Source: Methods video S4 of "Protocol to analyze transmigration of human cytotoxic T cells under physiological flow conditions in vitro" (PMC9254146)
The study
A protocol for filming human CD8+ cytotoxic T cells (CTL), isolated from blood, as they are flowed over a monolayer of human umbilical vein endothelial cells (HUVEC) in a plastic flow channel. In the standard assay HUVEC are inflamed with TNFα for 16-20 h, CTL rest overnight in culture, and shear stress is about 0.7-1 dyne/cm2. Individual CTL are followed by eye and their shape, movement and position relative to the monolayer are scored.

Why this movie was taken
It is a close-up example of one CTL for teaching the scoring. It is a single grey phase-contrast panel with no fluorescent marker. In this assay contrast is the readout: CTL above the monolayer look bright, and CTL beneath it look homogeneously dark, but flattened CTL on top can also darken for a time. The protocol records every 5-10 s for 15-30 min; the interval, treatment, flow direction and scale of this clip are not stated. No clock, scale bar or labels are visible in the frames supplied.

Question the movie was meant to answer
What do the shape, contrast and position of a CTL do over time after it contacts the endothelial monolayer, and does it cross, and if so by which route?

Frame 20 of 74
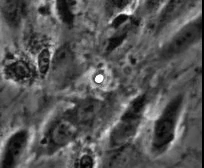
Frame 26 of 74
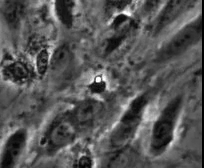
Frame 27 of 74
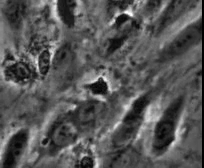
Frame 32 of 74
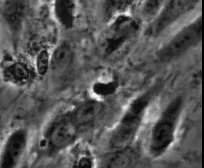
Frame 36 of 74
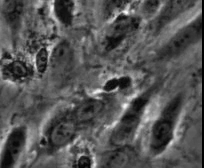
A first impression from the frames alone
The dark body swaps sides around the pinned point before the cell leaves. Frames show most dark area above the bright spot at 21-23, a second lobe below it at 23, and nearly the whole dark body below it by 26. A leftward process follows at 27-28 before the cell finally leaves rightward. If the pinned point is a pore (inference), the CTL tested several directions beneath the sheet while its rear was still held in the pore, so searching under the endothelium began before crossing was complete. Lobes searching on top around an anchored uropod could look the same.

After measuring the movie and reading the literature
Crossing T cell switches sides before slipping under
In one filmed killer T cell, a small bright part stayed fixed on a blood-vessel cell layer while the dark spread-out part shrank on one side and grew on the opposite side, before the whole cell went dark and moved away; whether the first dark part lay above or below the layer cannot be told.

The decisive test, depth imaging with labelled membranes and junctions, does not exist for this clip, and the anti-ICAM-1 control movie (mmc10) could not be opened. The side switch is therefore seen; its place above or below the endothelium is not.

A killer T cell lands, stays round and bright, then darkens around a bright point that moves less than a pixel from frame 20 to 26. The dark part is mostly above it at frame 21 (39 of 42 pixels), biased upward at 22-23 (94/68, 73/43), and wholly below by 26 (0/122). Frame 25 copies frame 24, so this is five exposures of one cell. The lower lobe is present by frame 22, so one lobe fades as another grows. The leftward process at 27-28 comes at or after loss of the bright knob, so only two directions are shown while it is visible.

Contrast gives mixed evidence. The upper lobe's centre (17-18) is as dark as the later body (16), unlike the grey-cored flat cell of mmc9. But the knob shrinks to 6 pixels and regrows to 29, which fits the authors' apical 'spreading' followed by rounding (Fig. 2A). In mmc1, cell 1 made an equally solid dark lobe, lost it and became round and bright. That is either spreading on top or a withdrawn probe; either way, solid darkness is not proof of crossing. I put lobes beneath at about 50% and spreading on top first at about 38%.

Of 11 usable hand-picked mmc1 events, 2 swung 60 degrees or more. Cell 5 went from upper left to below, but its first arm looks grey-cored. Cell 42 went -41 to 33 to -42 degrees, with its spot bright only for the outward part. Just 1 of 11 changed to the opposite side; most did not switch. So the main-movie event is uncommon in this sample, and no rate can be given.

The paper labels this cell transcellular with 'undirected spreading post TEM', placed after crossing. The nearest paper opened, PMC5810271, already shows T cells exploring beneath endothelium and retracting in 11 of 40. What is left as possibly new is one large lobe exchanged for its opposite around a fixed point. 'Testing directions' and any cause remain inference.

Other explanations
1. Spreading on top, then crossing (about 38%). The upper lobe is the apical 'spreading' phenotype of Fig. 2A (dark body with a bright spot), followed by partial rounding, and only the lower lobe enters. For: Fig. 2A and its legend (spreading 'quickly followed by a depolarization'); knob regrowth at f24; mmc1 cell 1, which darkened and rounded up again; mmc1 cell 5, whose first arm looks grey-cored by eye while its second lobe is solid dark. Against: the main upper lobe has no grey core at f22-23. Cell 1 can also be read as a probe beneath that was withdrawn, so it does not decide.
2. Passive push by flow (about 7%). For: the lobe moves from top to bottom, the likely flow direction inferred from one arriving cell. Against: the first lobe forms upstream; later processes go left and right; mmc1 cells leave in several directions.
3. Focus, drift, duplicate-frame or splice artefact (about 5%). Against: small drift, known duplicates, fixed landmarks, dark area growing smoothly over f24-27.

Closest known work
Nearest: PMC5810271 (opened). T cells under flow, imaged by DIC plus IRM, extend protrusions through junctions 'to explore subendothelial spaces', and 11 of 40 retracted pseudopods to the apical surface on meeting endothelial focal adhesions. Same: probing and withdrawal before commitment, with a method that does show which part is beneath. Different: at junctions; no opposite-side exchange around a fixed knob in the passages read. That exchange, in 1 main-movie cell, is all that is left as possibly new.
PMC8121105 (opened): serial block-face EM shows CD4 T cells sending numerous protrusions into and across brain endothelium before the nucleus passes, more through the cell body than junctions, read as searching. Different: fixed cells, protrusions up to about 1.7 microns, mouse.
PMC6051341 (opened): THP-1 monocytic cells scored for zero, one, two or more subendothelial pseudopods; non-cleavable L-selectin gives many. Different: cell type and perturbed state.
PMC9254146 (source): spreading phenotype and undirected spreading after crossing.

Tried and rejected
Drift and duplicate checks do not explain the exchange. Nearest-spot tracking locked onto halo, so the larger angles it gave are not used; replaced by a fixed anchor on 17 hand-picked mmc1 cells. Of these, 22 fell outside the anchor; 12, 31 and 35 gave drifting bearings or swollen areas consistent with merging into dark background; 25 and 28 lacked a stable isolated lobe. These 6 are excluded by my judgement; their nominal swings (cell 12 95 deg, cell 25 70 deg) are not counted. Usable: 1, 4, 5, 9, 15, 32, 33, 36, 37, 42, 49. Homogeneous darkness as a test of depth: rejected as decisive because of mmc1 cell 1, and the hole count in a check did not detect the grey core seen by eye in cell 5. Template match of the main clip in mmc1: best 0.24, no sign of the same field at scales and frames tried. mmc3: no pinned spot with dark lobes in sampled frames. mmc9: grey-cored flat cell, no pinned spot. mmc11: overview only. mmc5: technical video by legend, not viewed. mmc10 (ICAM-1 blocked, no crossing), the best apical-spreading control, was not opened because the five-movie limit was used, so that test is missing.

